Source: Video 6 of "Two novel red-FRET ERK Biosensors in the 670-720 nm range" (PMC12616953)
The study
The authors build two red/far-red FRET biosensors for ERK kinase activity and compare them with an existing CFP/YFP one, EKAREN4, in living human mammary epithelial cells (MCF-10A).

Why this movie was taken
It belongs to the control experiments. The cells carry two nuclear-localised sensors: EKAREN4 and REKAR67-T/A, a red sensor whose phospho-acceptor threonine is replaced by alanine. This movie shows only the EKAREN4 channel (identified from file order; the frames do not name the sensor). Single panel, pseudo-coloured from the CFP to YFP ratio; by the paper's figure key, white is low FRET and red is high FRET. EKAREN4 is designed so that phosphorylation by ERK raises FRET. EGF (100 ng/mL, ERK pathway activator) is added at 30 min; the MEK inhibitor PD-0325901 and EGFR inhibitor gefitinib (500 nM each, "PD/Gef") at 2.5 h. 20x objective, one image every 6 min, printed clock 0.1 to 8.1 h. The length of the scale bar is not printed (100 µm in the related figure).

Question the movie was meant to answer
Does the EKAREN4 signal change after each treatment in cells that also carry the mutant red sensor, and if so when and in which cells?

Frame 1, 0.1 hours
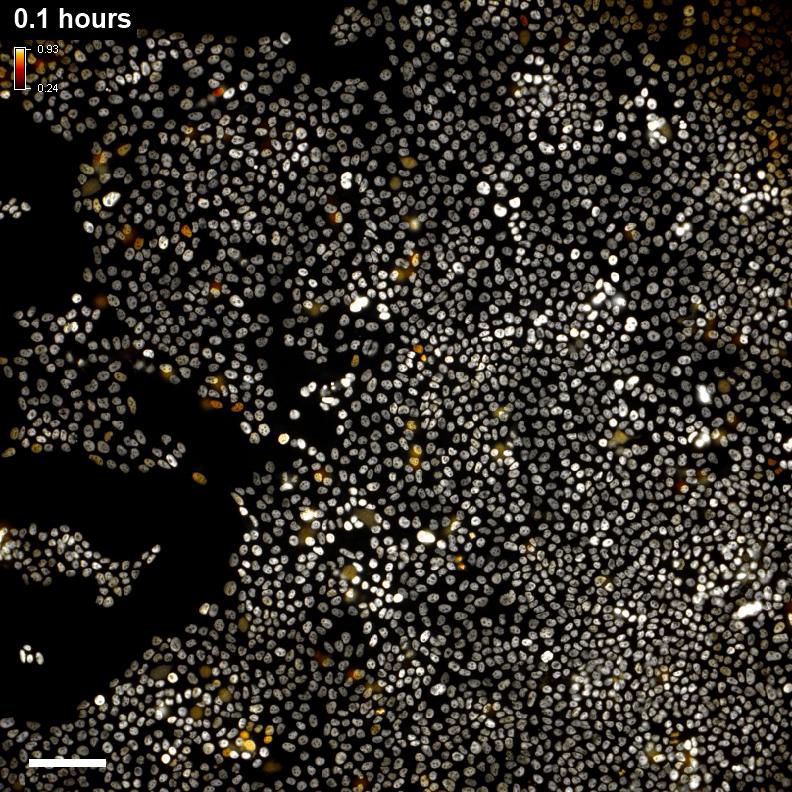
These MCF-10A epithelial cells form a sheet broken by open gaps, and each reports ERK activity from its nucleus: EKAREN4 fills the nucleoplasm and is sparse in the dark spots, probably nucleoli. In general, EGF binding to EGFR drives Ras, Raf, MEK and then ERK, part of which enters the nucleus. There ERK phosphorylates the sensor, whose phosphopeptide folds onto a binding domain and brings CFP and YFP together; phosphatases reverse this, so the signal tracks the balance of the two. REKAR67-T/A, which lacks its phospho-acceptor threonine, is visible in about 60% of these nuclei in the companion movie of the same field. EKAREN4 therefore shows whether ERK really switches on with EGF, and off with PD/Gef, so that a flat mutant signal could be interpreted.

Before EGF, nuclear ERK activity is low in most cells, fitting growth-factor deprivation, though the medium is not stated; the display bottoms out here, hiding small differences. Scattered nuclei, including a lone one in a gap and several around a bright cell cluster in the lower-left sheet, read higher, probably from spontaneous ERK activity.

Several large, smooth discs without nucleolar spots, at intermediate FRET, are probably mitotic cells whose EKAREN4 has spread through the cytoplasm. Other blurred high-FRET bodies are probably dying cells or remnants above the sheet. The rise toward one corner may be uneven illumination.

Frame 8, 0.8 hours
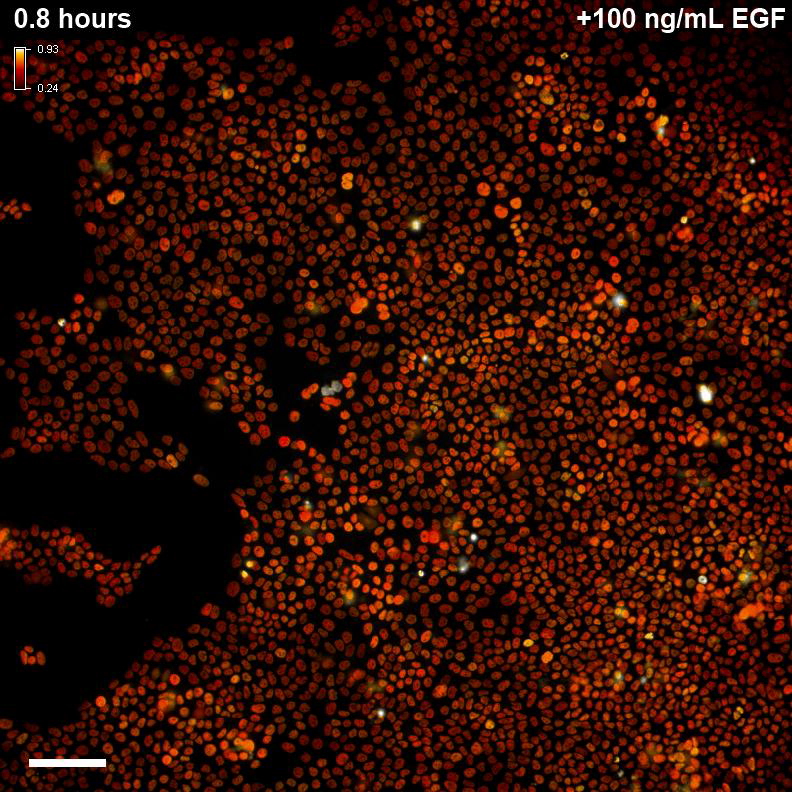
Nearly the whole epithelium switches on nuclear ERK within about two imaging intervals of EGF. Most nuclei hold the low-FRET baseline through 0.6 h; the median CFP/YFP ratio falls from at least 0.92 to 0.74 at 0.7 h and 0.68 at 0.8 h, with some 99% of nuclei responding. That speed fits a phosphorylation relay through existing EGFR, Ras, Raf, MEK and ERK, without new protein synthesis.

The rise is not perfectly synchronous. At 0.7 h small islands and the gap strip are nearer high FRET than much of the dense sheet, which then catches up. The link to crowding is weak and does not recur in two companion EKAREN4 movies, so uneven EGF arrival is at least as likely as poorer receptor access.

Before EGF the sheet was already active locally. Around the bright cluster in the lower left, adjacent nuclei read high at 0.1 h and fade while nuclei two or three cells farther out rise at 0.3 h, a small outward ERK wave. In starved MCF-10A, dying cells launch such waves through EGFR [PMC11308913]; no death is resolved here. The smooth discs meanwhile divide into daughter pairs, confirming mitosis.

A small cluster beside an inner gap and some rounded bodies stay low, probably dead or unhealthy. Gap margins have barely moved.

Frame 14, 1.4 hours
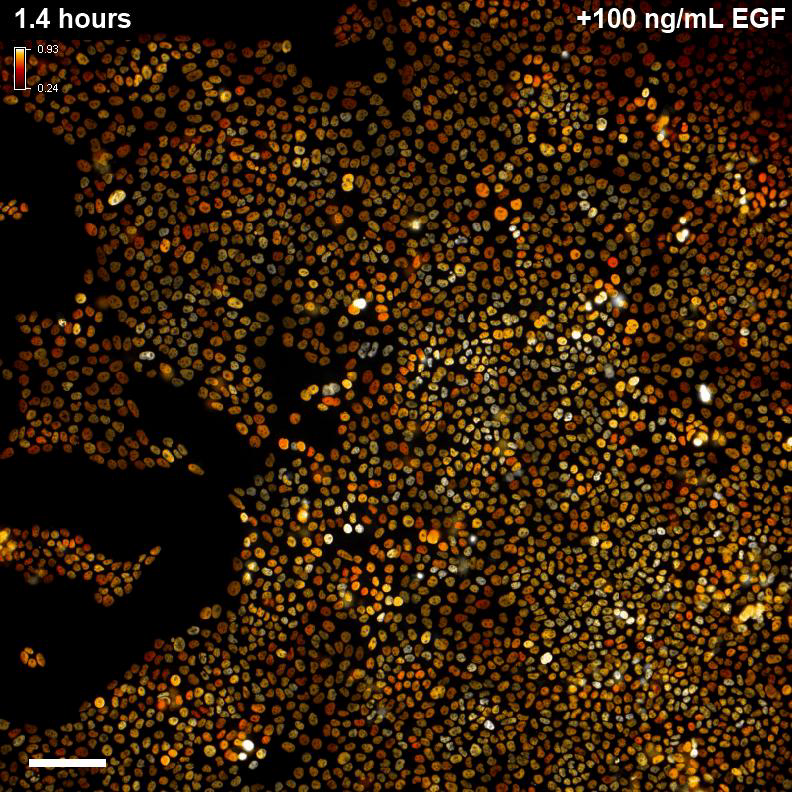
Nuclear ERK activity relaxes from its EGF-induced peak although no inhibitor has been added, so the cells are restraining the pathway themselves. The fall starts straight after the 0.8 h peak, slowly at first and steepest from 1.1 to 1.3 h. The median CFP/YFP ratio rises from 0.68 at 0.8 h to 0.71 at 1.0 h, 0.78 at 1.2 h and 0.84 at 1.4 h, at most two-thirds of the way back to baseline. The fall is slower than the rise and still partial: only 2 to 3% of nuclei are at the low-FRET end by 1.4 h.

As CFP/YFP FRET drops, phosphatases must be dephosphorylating EKAREN4 faster than ERK rephosphorylates it. Known brakes include EGFR internalisation, ERK feedback onto SOS and RAF, and newly made DUSP phosphatases; this movie cannot separate them.

Cells leave the peak individually: a few nuclei are back at low FRET by 1.2 h while neighbours remain high. Much of the dense central sheet has fallen furthest, whereas the small islands and strip in the gaps, and some interior clusters, retain more activity. Such differences between neighbours argue against uniform bleaching, and probably reflect differing feedback strength or the start of the asynchronous ERK pulses known in MCF-10A.

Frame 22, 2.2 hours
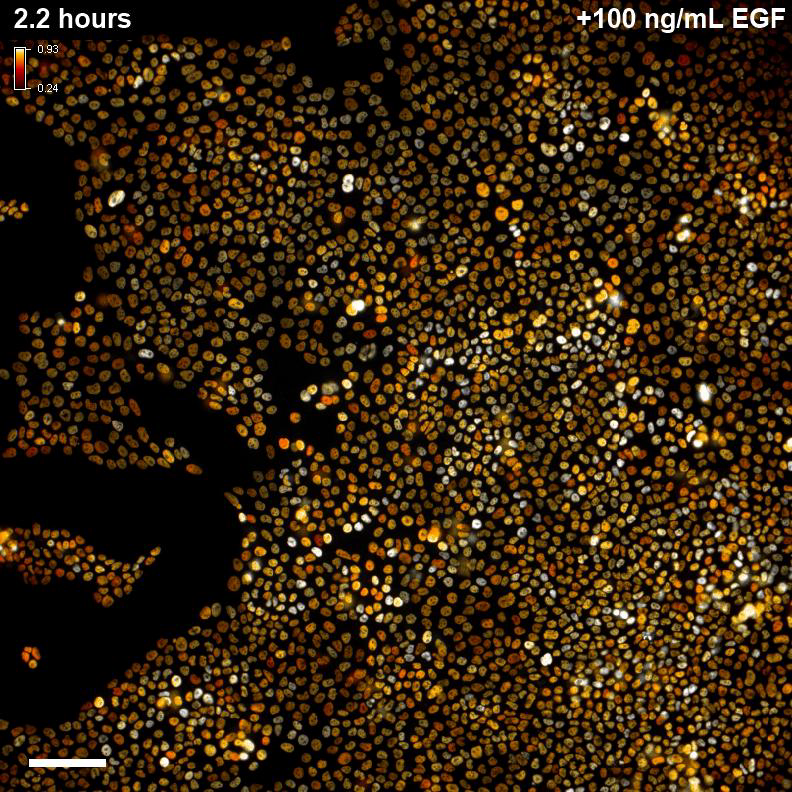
The EGF response settles into a plateau of intermediate ERK activity, kept up by cells that rise and fall out of step. The population changes little after about 1.5 h: the median CFP/YFP ratio moves only from 0.84 at 1.4 h to 0.85 at 2.2 h, while the cells still near the peak come down. Negative feedback and phosphatases have probably balanced continuing EGFR input, since no inhibitor has been added.

Beneath that steady average, single cells move both ways. About a fifth of tracked nuclei fall clearly in this interval, while about 8% rise again, some after dropping almost to baseline. In the smallest island one nucleus climbs back toward high FRET from 1.4 to 1.9 h while a neighbour declines. These are probably renewed ERK pulses, which feedback loops can produce when each cell recovers at its own pace. Neighbours going opposite ways argue against bleaching or lamp drift.

Groups of nuclei in the central sheet and near the gap margins now read close to the low-FRET end beside others at intermediate or high FRET. Gap margins have hardly advanced.

For the control, this residual activity leaves PD/Gef something to switch off.

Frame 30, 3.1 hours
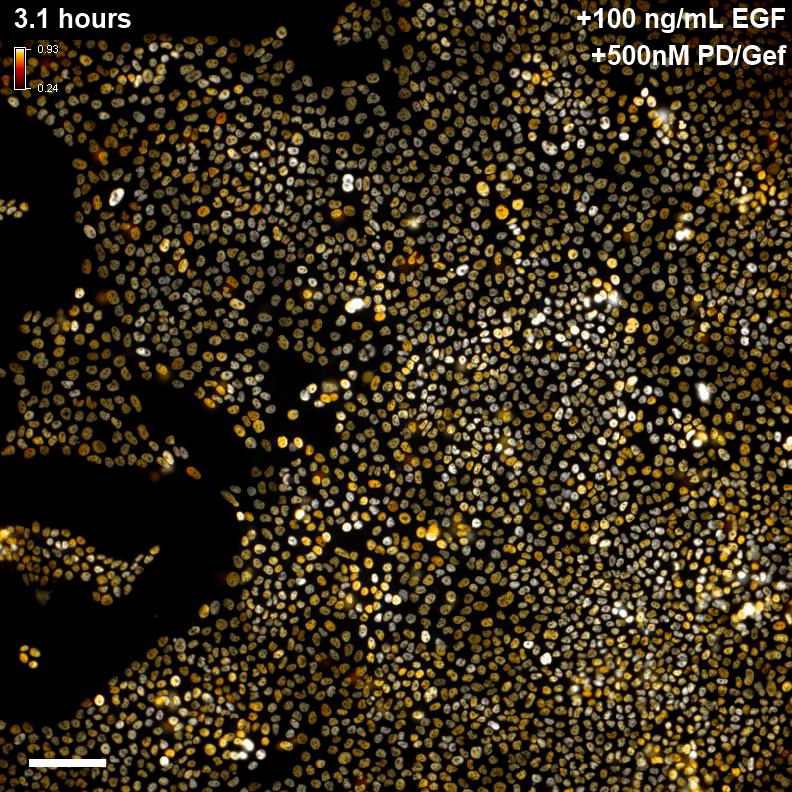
Nuclear ERK activity falls abruptly across the epithelium once MEK and EGFR are blocked, showing that the plateau depended on continuing signalling. Until 2.9 h the average stays intermediate and drifts down only slightly, but individual cells keep pulsing. Some nuclei that had returned to baseline flare back to near-peak FRET around 2.4 to 2.6 h and fade again, with neighbours unmoved. About 17% of tracked nuclei re-rise at least once between 1.4 and 2.9 h, so the plateau is partly a mix of cells that are on and off.

By 3.1 h, with the PD/Gef label now shown, nuclei throughout the field have shifted together toward low FRET, so the listed 2.5 h probably counts from EGF. PD-0325901 stops MEK from re-phosphorylating ERK, while gefitinib stops EGFR feeding the pathway. Phosphatases already in the cell then probably strip ERK and EKAREN4 within minutes.

Shutdown is only about half complete: the median CFP/YFP ratio is 0.89, between 0.855 at 2.9 h and the baseline of at least 0.92, and about a quarter of nuclei are at baseline. The gap strip, the smallest island and some cells beside the inner gap remain a little higher, several having started higher. Gap margins have barely moved.

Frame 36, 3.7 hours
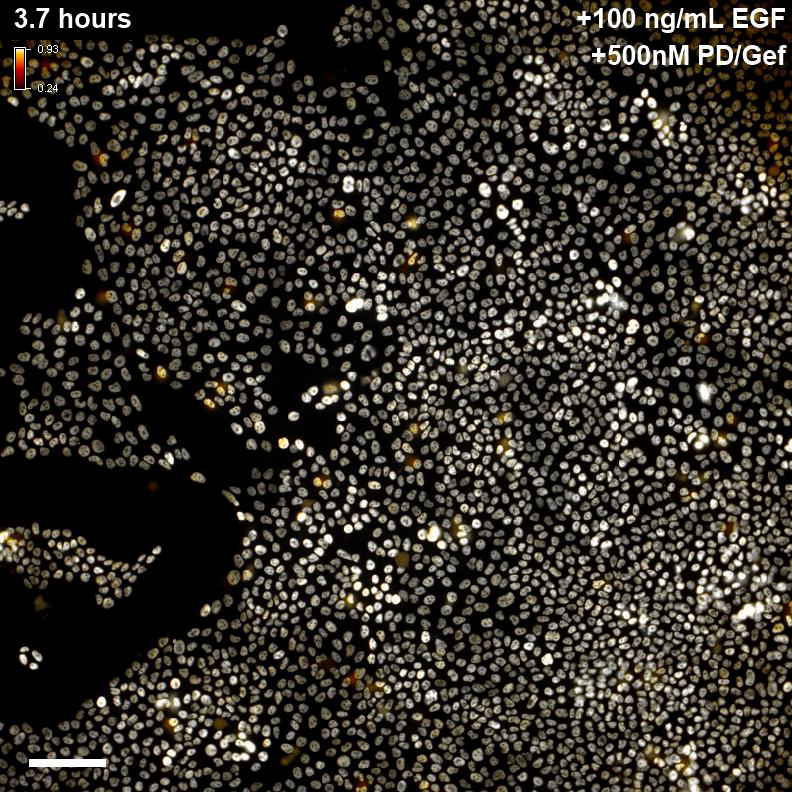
PD/Gef completes the shutdown of nuclear ERK signalling within two more imaging intervals, after which interphase cells stay quiet. About three-quarters of nuclei are back at low FRET by 3.2 h and over 90% by 3.3 h, and little changes through 3.7 h. With MEK and EGFR blocked, phosphatases probably act unopposed until almost no EKAREN4 remains phosphorylated.

The cells also become alike. The gap strip, last to arrive, joins the sheet near the pre-EGF level by 3.3 h, with the smallest island and inner-gap cells. Their earlier differences therefore came mostly from ERK pathway activity, though the bottom of the display could hide small residues. The pulses seen under EGF have stopped.

The block does not stop cells from entering mitosis. At about 3.6 h two cells, in the lower-left and central sheet, lose their sharp nuclei as EKAREN4 spreads through the cell, and become smooth discs at intermediate FRET by 3.7 h, as expected after nuclear envelope breakdown. Other nuclei remain intact, arguing against acute toxicity.

Blurred bodies above the sheet still read high, supporting a signal unrelated to ERK. The corner gradient also persists, favouring an optical cause. EKAREN4 thus confirms a reversible, pathway-dependent response.

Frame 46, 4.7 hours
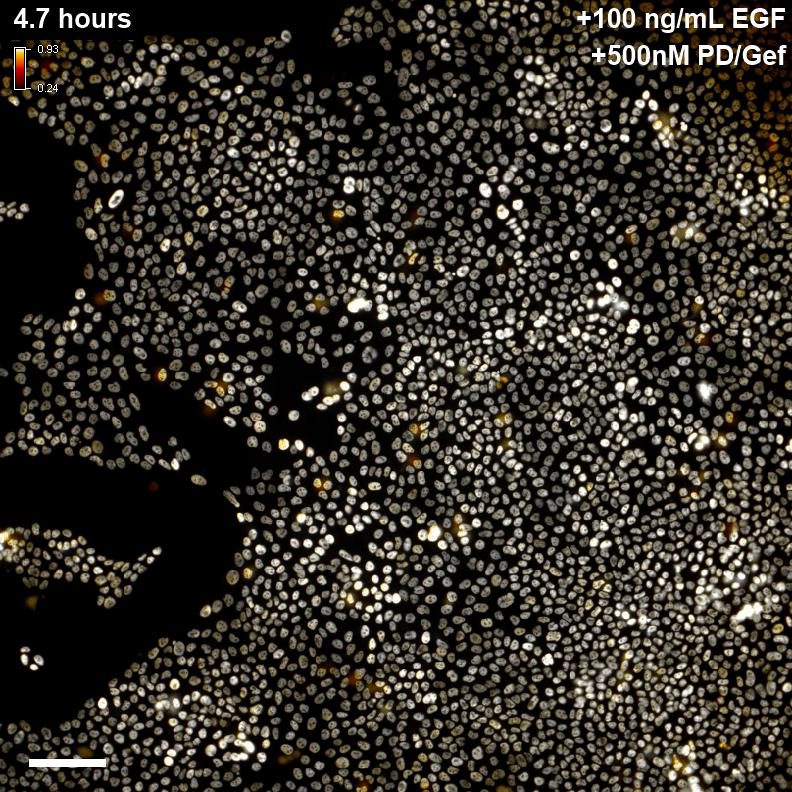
Nuclear ERK activity stays shut off in interphase cells: between 3.7 and 4.7 h nearly all nuclei remain near the low-FRET end, from the dense sheet to the gap margins, strip and smallest island. None of about 1,900 tracked nuclei shows a renewed pulse between 3.7 and 4.5 h, whereas many did under EGF.

The silence is informative because losing ERK activity also removes its feedback on SOS and RAF, and in many cells lets DUSP levels decline, which can allow the pathway to rebound. None is apparent here, about 1.6 h after the drop. Gefitinib probably keeps EGFR input low even if EGF is still present, while PD-0325901 holds MEK inactive. The steady level also argues against slow sensor drift as the main cause of the earlier declines.

Cells nevertheless keep dividing. Four smooth discs, in the lower-left, central and upper sheet, elongate and split into two bodies between 4.1 and 4.6 h, and small paired nuclei then form as daughters re-import EKAREN4; a further cell rounds up from 4.5 h. FRET is raised in the disc, then drops as the halves separate, so it follows mitosis rather than ERK. In other work, CDK1 phosphorylates EKAR-type sensors during mitosis and shuts down at anaphase, which fits. Gap margins barely move.

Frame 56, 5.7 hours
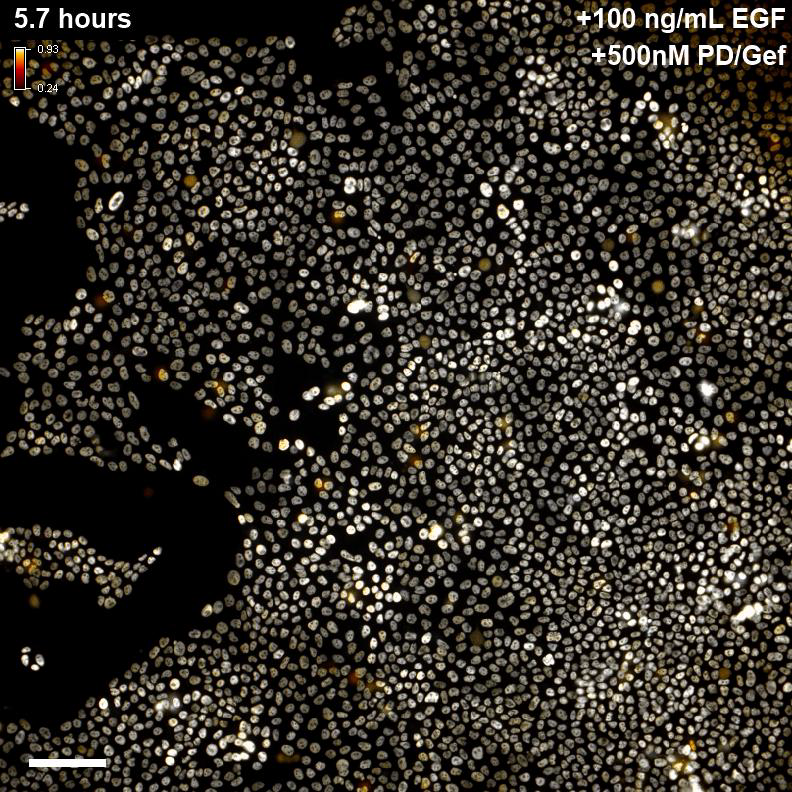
Most interphase nuclei remain near low FRET, so MEK and EGFR blockade still holds nuclear ERK down about 2.6 h after the drop, with no collective rebound.

Mitosis continues in scattered cells of the sheet. At least eight become smooth round discs at intermediate FRET in this interval, most after 5.1 h, as nuclear envelopes break down and EKAREN4 fills the cell. One beside the left gap is a disc from 4.8 to 5.2 h, splits by 5.4 h, and two small nuclei reform in its place by 5.6 h; several others are still discs or just entering at 5.7 h. The disc stage of about half an hour, ending in paired daughters, identifies mitosis rather than rounding before death.

Their raised FRET need not mean ERK has escaped inhibition. In the companion movie of the same field, discs that also carry REKAR67-T/A show no matching rise in the mutant sensor, which argues against dilution or cytoplasmic background alone and fits phosphorylation of EKAREN4, probably by CDK1.

A daughter pair born in the upper sheet near 4.6 h shows something further: its FRET returns to baseline by 4.8 h, rises slightly at 5.0 to 5.3 h, and falls again by 5.6 h. CDK1 should be inactive then, so this second rise needs another cause.

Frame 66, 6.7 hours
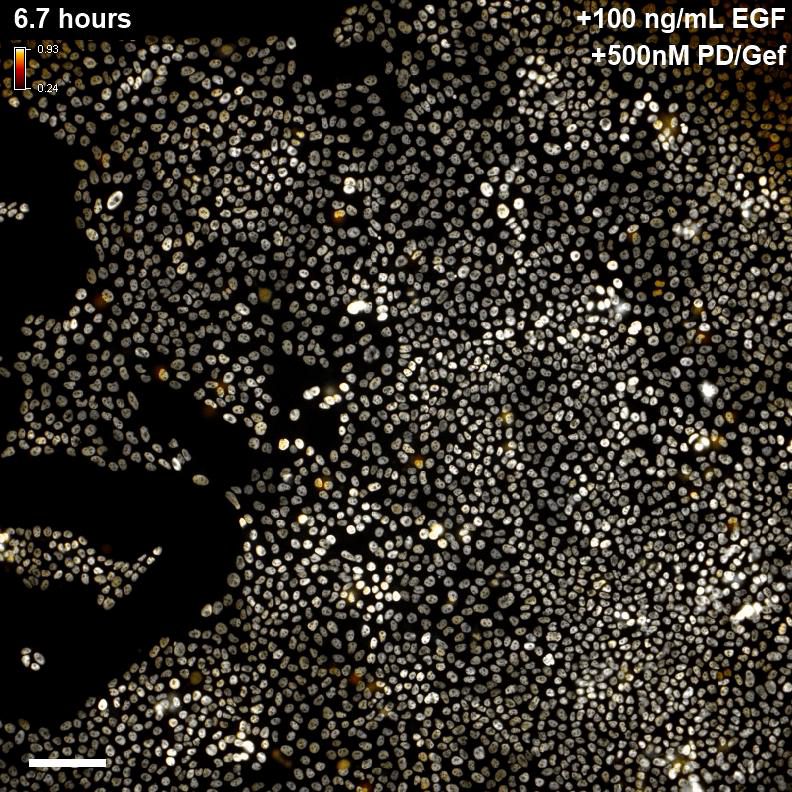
The blocked epithelium keeps dividing while nuclear ERK stays off: most interphase nuclei remain near low FRET through 6.7 h, with no collective rebound. One round disc in the upper right-hand sheet at 5.7 h splits into two pale halves by 5.9 h, and by 6.1 to 6.2 h two small, closely paired nuclei occupy its place, as expected if daughters rebuild nuclear envelopes and re-import EKAREN4. Several other discs across the sheet also end as daughter pairs, while at least two cells in the left and lower-left sheet round up after 6.3 h. These cells may have passed their growth-factor-dependent checkpoint before the block.

That pair returns to baseline FRET at 5.9 to 6.0 h, then reads far higher than the mitotic disc did, with a CFP/YFP ratio near 0.76 at 6.3 to 6.5 h, and is falling back by 6.7 h. A second pair rises too, but other new daughters do not. CDK1 activity normally collapses at mitotic exit, so it cannot simply explain this later peak. The mutant red sensor, faint in the strongest pair, shows no matching rise in the companion movie, which favours phosphorylation over altered nuclear composition. Brief ERK activity or another proline-directed kinase is possible, but the quiet neighbours argue against general inhibitor failure.

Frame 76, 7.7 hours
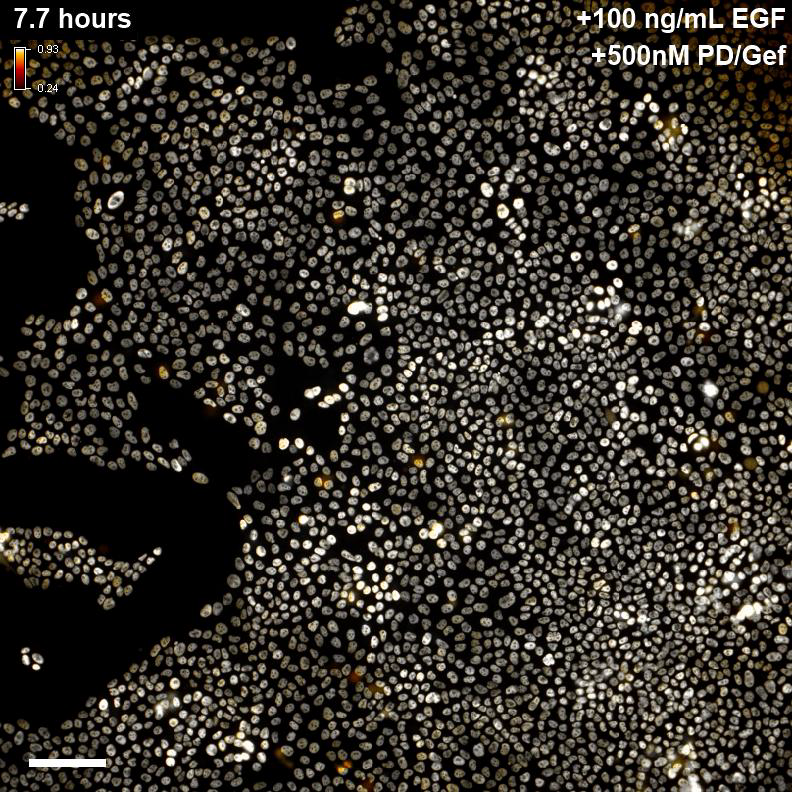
PD/Gef still holds nuclear ERK off about 4.6 h after the drop: interphase nuclei in the sheet, gap margins, strip and smallest island stay near low FRET, with no collective rebound or clear ERK pulse. Gap margins barely move.

Division continues against this silence. The strongly responding daughter pair in the upper right-hand sheet, still intermediate at 6.7 h, reaches baseline by 6.9 h, so its second FRET rise lasted well under an hour. Another pair in the dense sheet, separated near 6.5 h, repeats the sequence more weakly: baseline at 6.6 to 6.8 h, a slight rise at 6.9 to 7.1 h, then baseline again. This recurrence soon after division favours an effect of early daughter life over chance ERK reactivation, though a brief ERK pulse remains possible.

Smooth discs in the left and lower-left sheet split into pairs by about 7.0 h, and their daughters show little or no second rise. Two new discs form in the right-hand sheet from 7.2 h and persist to 7.7 h. Cells rounding this late were probably already in S or G2 when the block began.

Several blurred high-FRET bodies persist throughout, too long for ordinary mitosis, so those are more likely dying cells or remnants.

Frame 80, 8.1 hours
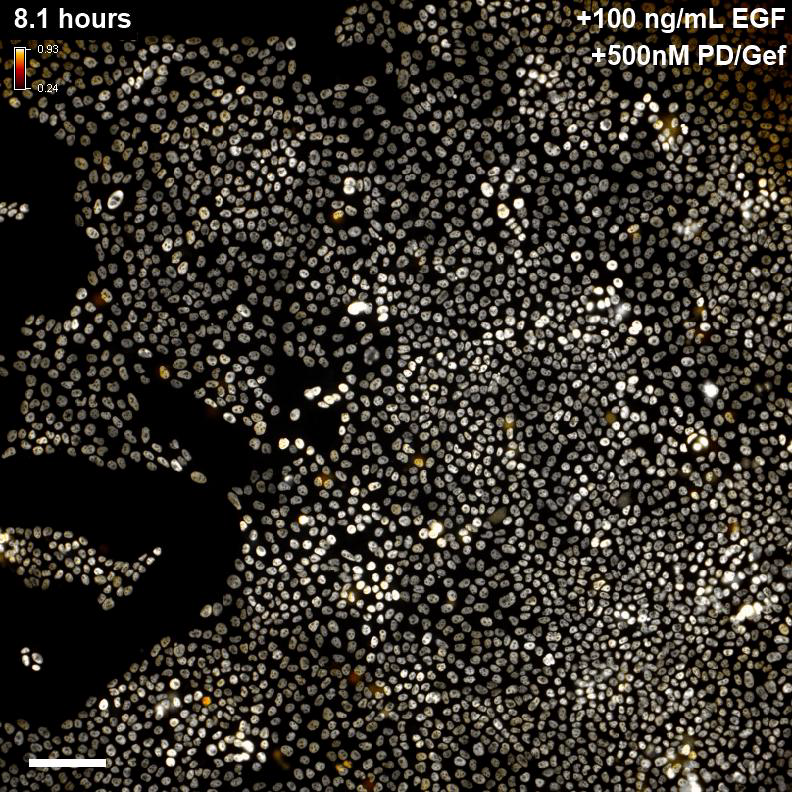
PD/Gef still holds nuclear ERK off at the end of the movie, about 5 h after the drop: interphase nuclei across the sheet, gap margins, strip and islands stay near low FRET, with no collective rebound. EKAREN4 thus answers the control question, since ERK in these cells rises with EGF, partly adapts, then shuts down durably.

Mitosis continues in the right-hand sheet. One nucleus, pale and spread out at 7.7 h, becomes a smooth round disc at intermediate FRET by 7.8 h and remains so to 8.1 h. Two more cells take on the same pale, smeared form at 8.1 h, probably as nuclear envelopes break down and dilute EKAREN4 into the cytoplasm. FRET rising after that step fits CDK1 phosphorylation. Of two older discs, one splits into two by 7.9 h and shows compact daughter nuclei by 8.1 h; the other elongates at 8.0 h and separates into two pale halves by 8.1 h. FRET drops in both as the halves part.

In the lower-left sheet one interphase nucleus that had stayed at baseline jumps to high FRET and becomes compact and round at 8.1 h, within one interval. It is a single existing nucleus, so not a new daughter; it is probably a cell starting to die, but the movie ends too soon to tell.

